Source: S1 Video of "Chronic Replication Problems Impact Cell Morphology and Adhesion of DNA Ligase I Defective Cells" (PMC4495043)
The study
The authors work with 46BR.1G1, a human fibroblast line with a mutation in the replicative DNA ligase I that causes low-level, chronic replication-dependent DNA damage. They compare it with derivatives expressing wild-type ligase I (7A3, 31W) and with control fibroblasts, and test whether the damage response kinase ATM influences cell shape, adhesion and migration.

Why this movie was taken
It is the control recording in a set of three time-lapse movies (control, 7A3, 46BR.1G1). The caption says only "control fibroblasts"; from the text these should be the GM847 human line. No drug treatment is mentioned for this movie. Cells were seeded sparsely in a 6-well plate (20,000 per well) and filmed on an inverted microscope with a 20x objective, with temperature and CO2 control. The single greyscale panel is a transmitted-light image with no fluorescent marker. Frame interval, total duration and scale are not given.

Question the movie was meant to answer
What shapes do control fibroblasts take, and how do individual cells move over time, when plated sparsely?

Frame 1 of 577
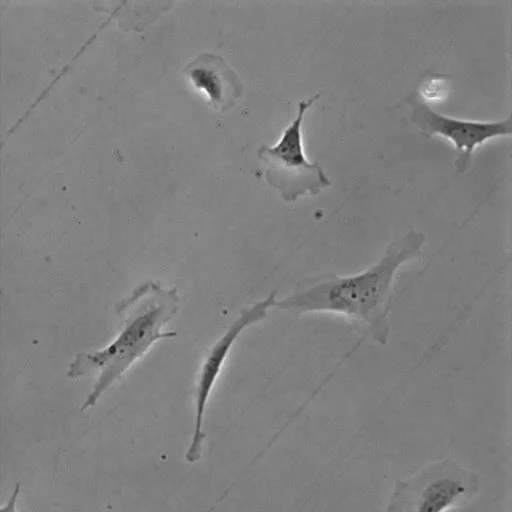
These control human fibroblasts, probably the GM847 line, crawl as individuals, and their shape shows how each is balancing protrusion, adhesion and contraction. In fibroblasts generally, Arp2/3-branched actin, switched on by Rac, pushes out a thin lamellipodium, integrin adhesions grip the substrate behind its edge, and myosin II pulls the cell body forward and peels the rear free. Sparse plating leaves few neighbours to steer a cell, so its own polarity should dominate its path. With functional ligase I, these cells give the baseline for asking whether chronic replication damage, acting through ATM, changes this machinery.

The cells are already attached and spread, but in differing states of polarity. One near the top has a broad, ragged lamellipodium on one side of a thick body and a narrow tail opposite, the layout of a migrating cell; two others form fan-like sheets around an off-centre body. A spindle-shaped cell touches the tip of a flatter, multipolar neighbour, whose concave edges between extensions suggest contractile tension strung between adhesions. A rounded, refractile body beside another stretched cell could be a mitotic, poorly attached or dying cell. Direction of travel cannot be read from one frame; the fans only predict it.

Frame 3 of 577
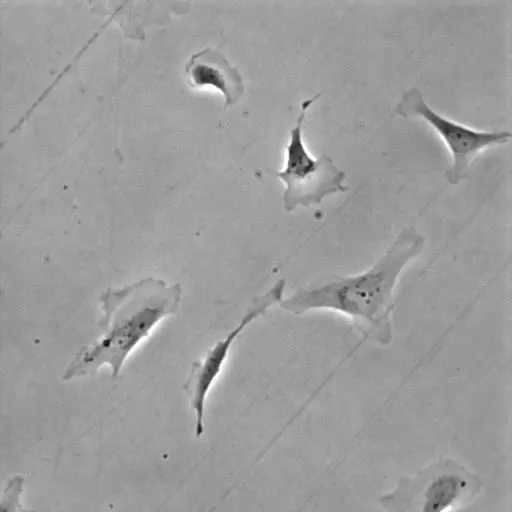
The cells are turning polarity into movement by resetting the balance between front protrusion and rear grip. The tailed cell confirms the direction its lamellipodium predicted: its body has moved toward the sheet, while its tail tip has stayed put and the tail has stretched to a thread with a small knob. Adhesions at that tip are probably resisting myosin II pull.

Elsewhere the rear is giving way. The fan-bearing cell left of the spindle cell has lost its side spike and pulled in most of one long rear process, mainly in the first step, as its front sheet widened. This suggests adhesions released under stored tension. The spindle cell's far tail has also shortened, and a small new sheet has appeared along its flank, so its polarity is not fixed.

The rounded body vanished within one frame without leaving daughters beside it, so it was more likely loosely attached or floating than mitotic. Its neighbour is now a three-pointed cell with a spreading tip near that site.

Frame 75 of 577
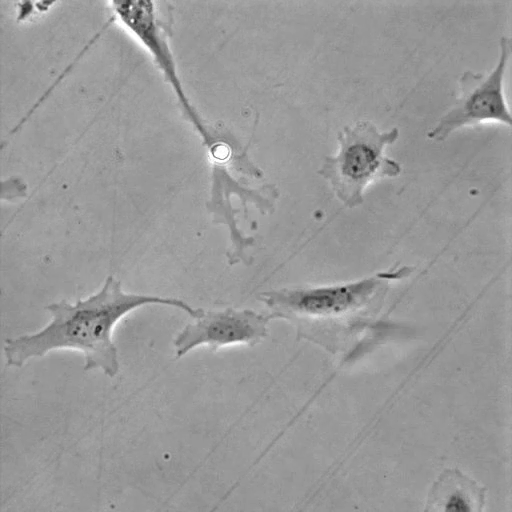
The cells repeatedly dismantle and rebuild their polarity, so a front that looked committed does not predict a lasting path. The tailed cell advanced behind its sheet and trailed a long tail, then lost that tail, pushed out competing lobes and spread on nearly all sides. It drifted back the other way, probably because Rac-driven protrusion was no longer confined to one edge.

The spindle cell made a fan at its former tail end and crawled toward its left neighbour, drawing its old front into a thread that came free of the multipolar cell. It touched the left cell, shortened, then extended again and now spans both neighbours. The withdrawal resembles contact inhibition of locomotion, but is transient. My expectation that intrinsic polarity would dominate was too simple: these cells meet often.

A large cell's process reached the small crescent cell, which slid ahead of it, stretched, then collapsed within a single frame step into an irregular refractile body, losing its grip all at once. It is now a small sphere at the process tip and has not divided, so it is probably dying. Only after the collapse did a sheet spread beyond the sphere, in line with the process. The sheet, now perforated, is probably the large cell's own front passing the body.

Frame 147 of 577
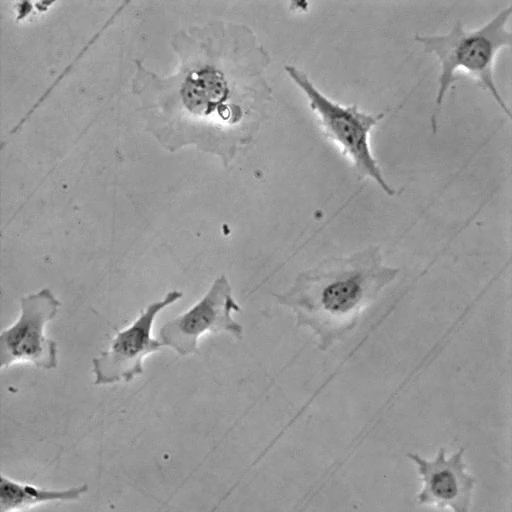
The left neighbour of the spindle cell has divided, so control cells interrupt migration to rebuild adhesion and polarity after mitosis. It drew its long processes back toward the body, became a sphere with a dark centre within one frame step, and about five frames later cleaved into two refractile daughters. Both flattened within a few frames into a chain: one now lies at the field edge, the other stretches between a ragged sheet and a narrow process and touches the spindle cell. In other adherent cells, focal adhesions are dismantled at mitotic entry (PMC9106588) and cortical tension rises; mitotic exit reverses this. A cell cut by the lower edge had rounded and respread earlier, but whether it divided lies outside the field.

The perforated sheet probably belonged to the large cell: it narrowed into a strand that briefly reached the junction of the spindle and multipolar cells, withdrew, then re-extended and joined a process raised by the spindle cell. That link thinned and snapped, leaving a dark fragment between them as the large cell's body advanced and spread almost radially. The refractile remnant stayed with this cell and now sits beside its nucleus, which favours a dying crescent cell; whether it is engulfed or merely stuck is unclear.

The formerly tailed cell has repolarised into a spindle, while the multipolar cell stayed broadly spread.

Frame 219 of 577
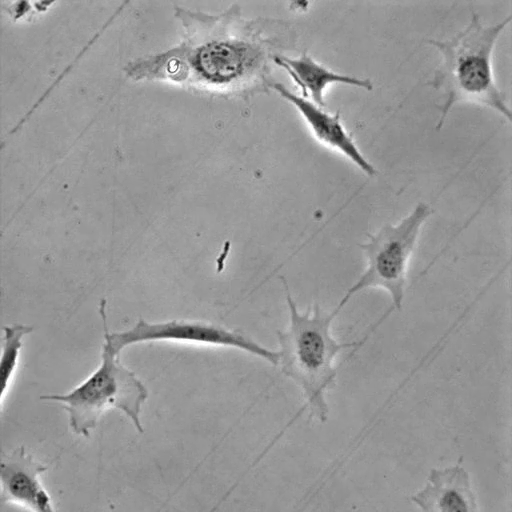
Two more cells have divided, so local proliferation, as well as migration, is now creating neighbours in this sparse culture. The multipolar cell rounded up first, followed by the formerly tailed spindle; condensed chromosomes probably form the dark cluster visible inside the latter. Each passed from rounded cell to spreading daughters within a few dozen frames, suggesting that its adhesion machinery was quickly rebuilt.

The multipolar cell kept thin retraction fibres while round, and its daughters separated roughly along that line. In other cells, such fibres transmit substrate tension that orients the spindle, so this mother's earlier grip probably guided its division. The tailed cell yielded one branched daughter and one spindle close to the mother's former long axis.

The older spindle cell now bridges one new daughter and its left neighbour, its smoothly curved edge suggesting contractile tension between end adhesions. The large cell has polarised, carrying the refractile remnant around its nucleus; this supports firm attachment or engulfment without distinguishing them.

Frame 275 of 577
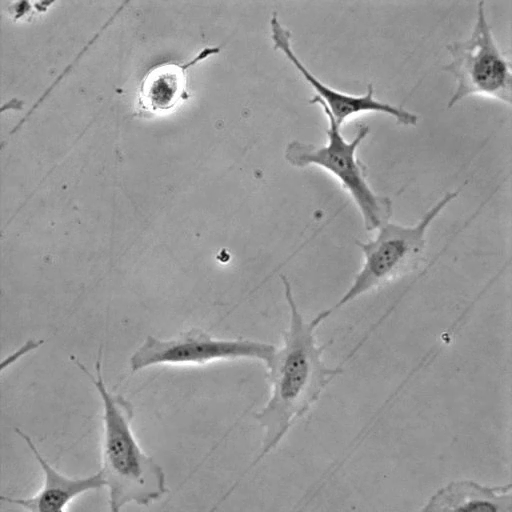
The large cell has abandoned migration and rounded up, releasing nearly all its substrate grip. It first reached the spindle daughter of the formerly tailed cell, then thinned to a strand that parted as the two drew away. Its sheet contracted to concave, ragged edges before the body became a bright sphere within about two frames, strung on a few stiff fibres of which one, with a dark knob, still stands out. Mitotic rounding is likely, with the dark centre perhaps condensed chromosomes, but death remains possible; daughters or blebbing would decide. The refractile remnant was not lost: it followed the shrinking cell and sits at the sphere's lower margin.

The spindle daughter moved away, met one of the multipolar cell's daughters, then opened a new lobe on its far side. Contact probably suppressed protrusion locally, favouring another front, although the contact persists.

The older spindle cell lost its left-hand contact as that neighbour moved away behind a broad sheet. Its arc then shortened and straightened, supporting the earlier idea of tension between end adhesions.

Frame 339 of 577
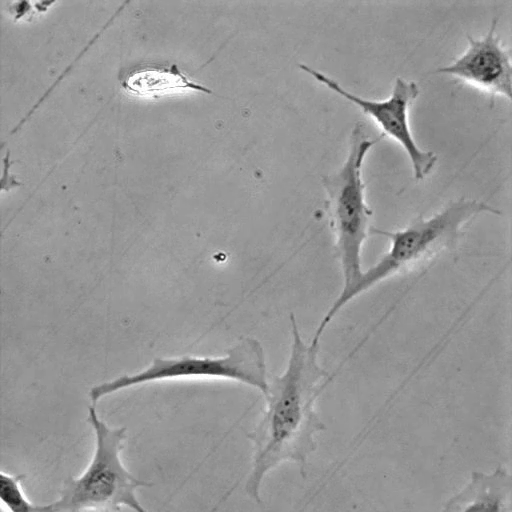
The large cell has failed to divide and is probably dying after a long arrest as a sphere. It stayed round with a dark centre for about 30 frames, roughly two to six times as long as the earlier dividing cells. It then erupted in small blebs over its whole surface, turned granular, and drew out into a narrow, still refractile body ending in one stiff process. Death during or after a blocked mitosis fits best: under antimitotic drugs, arrested cells either die or slip out undivided (PMC3006339). The crescent cell's remnant bulged from the sphere's margin as a separate bright bead, then vanished behind the elongating body, so it was probably attached at the surface.

The spindle daughter's far-side lobe widened, then collapsed to a spike and disappeared, so contact did not commit it to a new front, as I had suggested. It contracted between its sister and the multipolar cell's daughter, re-spread, then aligned against the latter as its link to the sister thinned. The sister opened a new lobe, again reassigning its front.

The left neighbour reversed and extended back to the older spindle cell, which lengthened again into an arc. These contacts, and probably the tension they carry, are reversible.

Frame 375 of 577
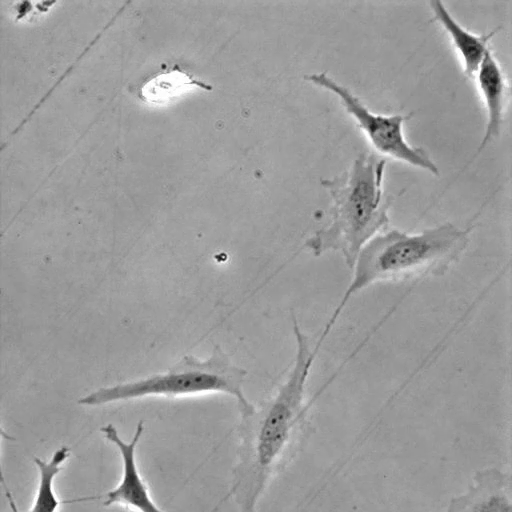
The culture has gone through another burst of division. The spiky cell near the upper edge rounded with a dark central mass, probably condensed chromosomes, then became two bristly daughters that quickly stretched out end to end. The left neighbour shrank, keeping a strand to the spindle cell, then rounded and gave two cells about eight frames later; both are already polarised. A cell at the lower-left edge had rounded slightly earlier. It is not the left neighbour's sister, which had left across the edge long before, but a separate cell that had wandered beside it; its daughters are not clearly in view.

The spindle cell lost its left-hand contact as that neighbour rounded, yet stayed long and later straightened, so its end must grip the substrate itself.

The large cell remains refractile and has shortened again without respreading, so death looks likelier still.

The formerly tailed cell's upper daughter repeatedly retracted and re-extended a process along one axis, suggesting a persistent polarity axis despite unstable protrusion. Its sister broadened again as their link thinned.

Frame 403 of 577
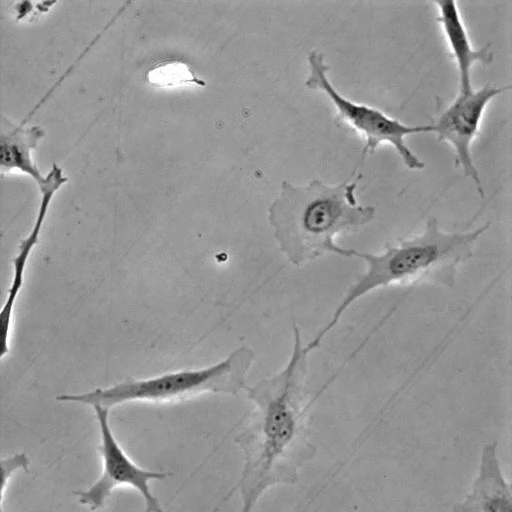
The cells keep exchanging one contact for another, and each exchange moves the site where they protrude. The formerly tailed cell's upper daughter put out a lobe from its flank while one of the new bristly daughters broadened and extended toward it. They met, and the join then drew out into a thin bridge, probably under tension from both bodies.

Meanwhile its sister lost their link, briefly reached back with a new process, then withdrew it and spread into a broad sheet on the opposite side, leaving only a dark knob and a faint thread. This fits contact-dependent redirection of protrusion, although the sister still touches the multipolar cell's daughter.

One daughter of the left neighbour quickly reached the spindle cell, restoring contact at that end. The spindle cell's flank sheet shrank as a broad lobe formed at its opposite tip, suggesting protrusion became concentrated at one pole.

New cells crawled in at the left edge. The large cell stayed compact and refractile, lost its surface blebs and showed no respreading, consistent with death.

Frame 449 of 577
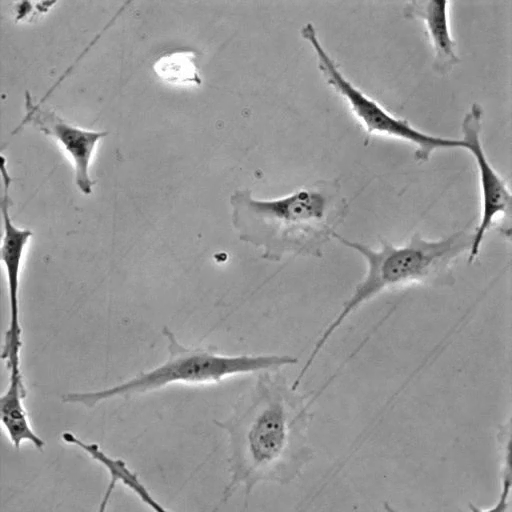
The sister of the formerly tailed cell's upper daughter has taken hold of its own left-behind knob and carried it inward. It briefly reached back to the upper daughter, withdrew, and the knob then rounded up beside its nucleus and moved with it. Uptake is plausible, or retrograde actin flow may be dragging a surface-stuck particle. The sister's sheet now extends away from the multipolar cell's upper daughter, their link reduced to a faint thread.

The upper daughter's bridge to the bristly daughter broke; it then re-extended along the same axis and reconnected, forming a tense-looking arc, while the bristly sisters separated. This supports a persistent axis beneath transient contacts.

The spindle cell lost its left-hand contact again, and its body advanced toward the opposite pole as the lobe there narrowed. The flat cell ahead, which is the multipolar cell's other daughter, withdrew its long process and spread radially, losing polarity. At the left edge, a newcomer entered behind a fan, touched another cell, then separated.

Division continued too: a cell at the lower-right corner rounded, appeared a few frames later as two refractile lobes, and was spreading again at the edge.

The large cell remains refractile, now granular and ragged, further favouring death.

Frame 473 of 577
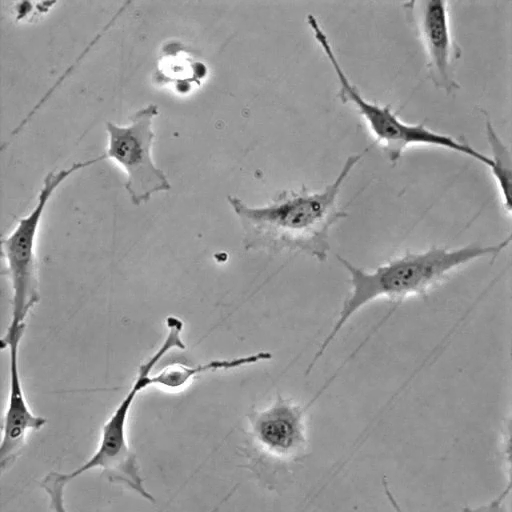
The spindle cell has abruptly given up its long, spread shape after another cell crossed its left arm. The crossing cell, perhaps the left neighbour's daughter, brought a broad lobe against that arm, then passed over or under it and protruded beyond, so contact did not stop its advance. In the last step the spindle cell's body shrank to a small refractile lens, leaving a ragged opposite process and a faint thread along the old arm. Mitotic entry or contractile detachment is possible; the crossing may have helped loosen its grip.

The flat cell drew its sheet inward more gradually, leaving fine fibres around a compact body. It is probably rounding for mitosis, though daughters are needed to confirm this.

The sister with the knob reached the upper daughter again, while its own sheet narrowed, showing that its redirection away from contacts was temporary.

The large cell grew several rounded, dark blebs around its refractile core, strengthening the case for death.

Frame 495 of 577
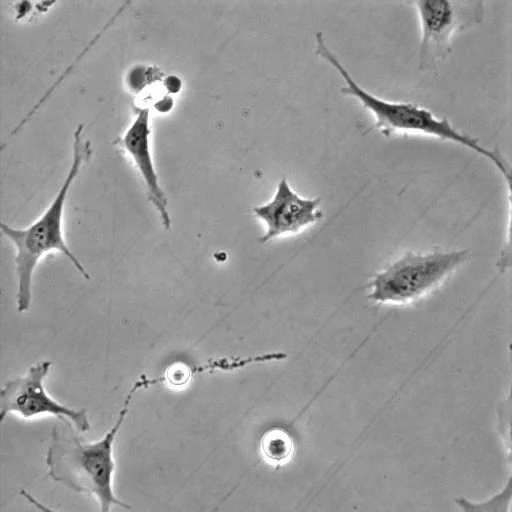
Two cells have completed rounding, but probably not by the same route. The flat cell drew in its margin and within a dozen frames became a sphere with a dark central mass, sometimes bar-like, supporting mitotic entry with condensed chromosomes. The spindle cell also became a sphere, but without a clear chromosome mass; its right arm was left as a beaded fibre, so mitosis remains unproven. The crossing cell pulled back, touched a left-edge newcomer, then spread a new sheet while a beaded tether still linked it to the sphere.

The large cell's remains are being moved by a neighbour. A small migrating cell reached them with a process, then within a few frames they shifted toward its body, still bearing swollen blebs. Traction is likely; fibroblasts can engulf dying cells, but uptake is not shown.

The knob-bearing sister lost its contact and, in the last step, contracted into a star. The multipolar cell's daughter also withdrew its long process, while the upper daughter briefly joined the cell above it.

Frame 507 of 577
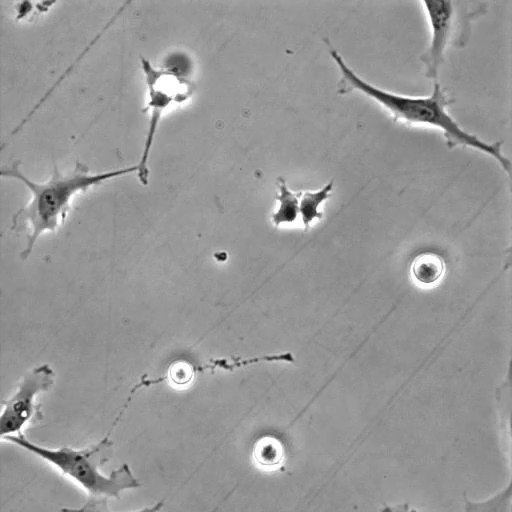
The knob-bearing sister has divided, so its star-shaped contraction was mitotic rounding. It became a sphere almost at once, pinched into two lobes a few frames later and now has two spiky daughters gripping the substrate again. Its own mother divided before frame 219, so this lineage has completed a further cycle within the movie. The upper daughter, from the same mother, remains spread and migratory, so these sisters are not in step. The multipolar cell's daughter drew in more gradually, then rounded around a dark centre, probably entering mitosis too.

The flat cell and spindle cell are still spheres; neither has divided, although the sister rounded and divided within this interval. Mitotic delay is possible, and the spindle cell's mitosis remains unproven.

The small migrating cell moved its body against the dying remains while a neighbour linked to its opposite process. The remains now overlie it with fewer visible blebs, making engulfment plausible but unproven. The crossing cell thinned its tether and built a new front away from the newcomer.

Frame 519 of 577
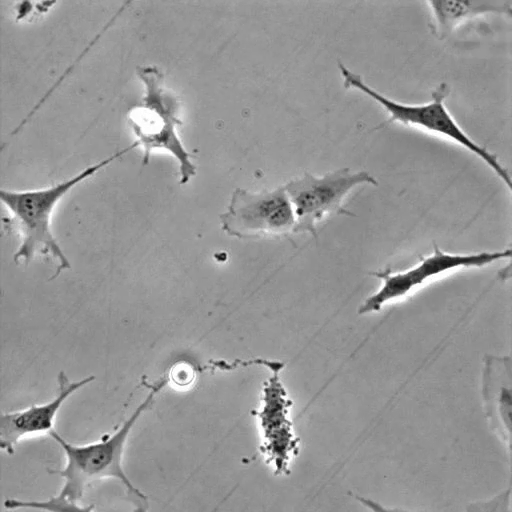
Both dark-centred spheres have now completed mitosis, almost together. The flat cell and the multipolar cell's other daughter are sisters, and they cleaved only about two frames apart, more than 330 frames after their mother, although the flat cell had waited about 30 frames as a sphere and its sister about ten. The flat cell split first, in a burst of surface blebs. In other cells, such blebbing accompanies cytokinesis as cortical contractility peaks. The second pair quickly smoothed into a chain stretched end to end. The flat cell's pair began spreading, then narrowed into a column studded with blebs beside the tip of the spindle cell's old fibre. This could be early death or prolonged blebbing; respreading would decide.

The knob-bearing sister's daughters have re-formed nuclei with visible nucleoli and spread into broad sheets, still adjoining. The spindle cell remains an undivided sphere, making arrest or death more plausible, while the crossing cell re-extends to it, apparently along the old tether.

Beside the dying remains, the neighbour lost contact with the small cell, then reconnected through a thread that pulled straight, suggesting tension. The swollen bleb turned pale and partly hidden as the small cell moved around the remains, but its outline persists; engulfment remains unproven.

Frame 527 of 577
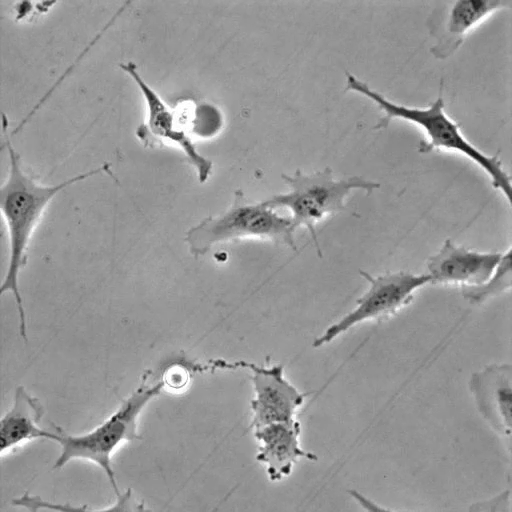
The flat cell's daughters have survived their violent exit from mitosis: the blebs crowding their column thinned out as two separate, flattened cell bodies with re-formed nuclei emerged, so this was prolonged blebbing rather than early death. Actin cortex and membrane are probably settling as adhesions re-form, with the remaining blebs confined to the margins. The multipolar cell's upper daughter has given two cells that also spread, smoothing from a narrow chain into two bodies joined by a thin neck, while a gap widened between the knob-bearing sister's daughters as one extended outward.

The dying remains show their large, smooth bleb in full again, and now sit against the small cell's flank, which argues for attachment over completed engulfment. The neighbour's link snapped early; it recoiled, stretched along another axis, then sent a thin forked process back, short of contact.

The spindle cell remains an undivided sphere, while the crossing cell elongated and moved toward it, still touching the newcomer behind.

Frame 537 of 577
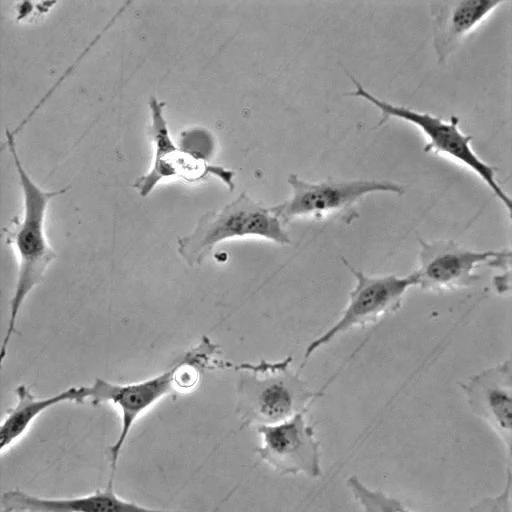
The flat cell's daughters have rebuilt their grip and begun to separate their paths. Their marginal blebs gave way to thin sheets and fine spikes, the upper daughter staying flat while the lower one widened its sheet away from its sister. Rac-driven lamellipodia have probably replaced contractile blebbing. The knob-bearing sister's daughters closed their paired bridges down to one narrow contact: one keeps a fan, the other draws out a long, pointed process away from it.

The small cell is hauling the dying remains as cargo. It pushed out lobes on its lower side, then moved that way with the remains swinging round its flank, and finally extended a process beyond them. They stay bright and bulky, so engulfment remains unproven. The neighbour's reaching process shortened as its body slid along its long axis, away from the small cell.

The crossing cell pushed a ruffled lobe past the spindle cell, which is still an undivided sphere. The newcomer let go, then re-extended and reconnected.

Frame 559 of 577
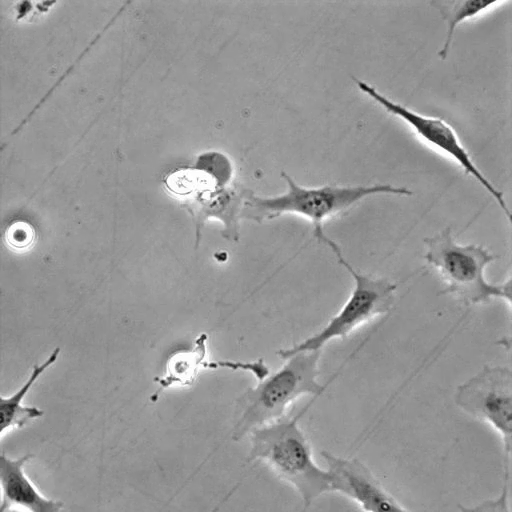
The neighbour at the left edge has let go of the substrate and probably entered mitosis. It first narrowed, then pulled in its processes and became a sphere with a dark central mass, probably condensed chromosomes; no division has followed yet.

The crossing cell freed itself from the newcomer, briefly linked to the cell below, then released that too and advanced past the spindle cell's sphere. That sphere, round for more than 70 frames, stretched into a granular oval, which could be late mitosis or loss of integrity. In the last step the crossing cell abruptly contracted onto it, and one refractile body now holds a dark-centred sphere with stiff, beaded processes. The crossing cell is probably rounding for mitosis, although death cannot be excluded and engulfment cannot be established.

The small cell stopped hauling the dying remains far. Instead the knob-bearing sister's fan-shaped daughter crawled to them and spread against their edge. The small cell put out spikes all round, then suddenly lost them and probably rounded against the remains, while the daughter's reduced sheet persists beside them.

The multipolar cell's upper daughter's progeny parted, and one immediately bridged to the other knob-bearing sister's daughter. The flat cell's daughters spread further and each gained a new neighbour, further evidence of recovered adhesion.

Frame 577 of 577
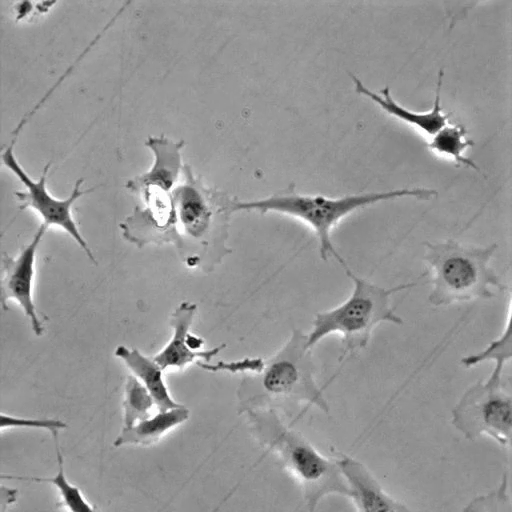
Mitotic exit dominates the end of the recording as several spheres give way to spreading cells. The left-edge sphere pinched in two, and its daughters became spiky and pulled apart, still joined by a narrow contact. The long spindle near the upper edge, which is the formerly tailed cell's upper daughter, rounded on its retraction fibres and divided about five frames later, some 65 frames after its knob-bearing sister. Its daughters lie end to end along its former axis; in other cells such fibres guide the spindle and preserve a memory of interphase shape (PMC7614879). A lower-left cell also rounded and appeared to split.

The joined spindle and crossing cells gave four spreading bodies beside the old beaded fibre. A lower, blebbing part flattened first into two, then the dark-centred upper sphere cleaved into two about ten frames after it formed. The lower pair are probably the spindle cell's daughters and the upper pair the crossing cell's, so I was wrong to lean toward death or permanent arrest for the spindle cell; its long rounding fits mitotic delay.

The small cell has respread on both sides of the dying remains, probably as two daughters, with the fan-shaped cell alongside. The remains stay refractile between them, so engulfment is unresolved.

These controls therefore change shape by cycling between polarised migration, reversible contact, and mitotic loss and recovery of grip.

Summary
These fibroblasts move by coupling protrusion at one edge to traction and rear release, probably driven by Rac-dependent actin assembly, integrin adhesion and myosin II. At frame 1 about eight cells, some cut by the field edge, were mostly solitary spindles, fans and multipolar forms. By frame 3 the tailed cell was advancing behind its sheet; by frame 75 it had lost its tail, spread and drifted back. Contacts repeatedly formed, stretched and broke, often shifting where cells protruded.

Division interrupted this cycle: the left neighbour had divided by frame 147, two more cells by 219, further cells by 375, one at the lower-right corner by 449, and many from about 503 to 577. Dividing cells rounded on retraction fibres, and most daughters soon regained grip and polarity. The multipolar cell's two daughters divided within about two frames of each other, the tailed cell's two about 65 frames apart. The large cell rounded by frame 269, never divided and probably died; a migrating neighbour later hauled its remains. At frame 577 roughly twenty cells or parts of cells occupied the field, so the culture was no longer sparse.

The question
The movie answers the shape question clearly and the movement question partly. Control cells have no single shape: individuals switch between fan (frames 1 and 449), spindle or arc (1, 219), multipolar (219, 577), nearly radial spread (449) and mitotic sphere (507). Movement is individual and intermittent: cells advance, pause, reverse and repolarise, as the tailed cell did between frames 1 and 147. Paths often changed at contacts or after division, so they do not isolate intrinsic persistence. Without scale, frame interval or tracking, I cannot give speed or directionality, and this control alone cannot show an effect of ligase I or ATM.

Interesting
1. Time spent as a sphere varied widely, even in controls. Eight cells that could be timed cleaved about 5 to 12 frames after rounding, and the flat cell after about 30. The spindle cell stayed round from frame 477 to about 551, and the large cell blebbed and died after about 30. This could be mitotic delay. Confidence is moderate, because the crossing cell rounded onto the spindle cell at 559 and obscured its division. Imaging labelled histone, with and without a spindle-checkpoint inhibitor, would test it.

2. The flat cell's daughters formed a bleb-studded column at frame 519, yet flattened by about 529. Blebbing probably reflects high cortical contractility before adhesion recovers, so still images could miscount it as death. Survival is clear, the mechanism a guess; myosin and membrane markers, caspase reporters and mild ROCK inhibition would test it.

3. The small cell moved the dying remains between about frames 495 and 540, and later spread on both sides of them. Fibroblasts can engulf apoptotic cells (PMC5712531), so this could be attempted clearance or simply adhesion. Transport is clear, engulfment uncertain; confocal imaging with a pH-sensitive dye on dying cells would separate them.

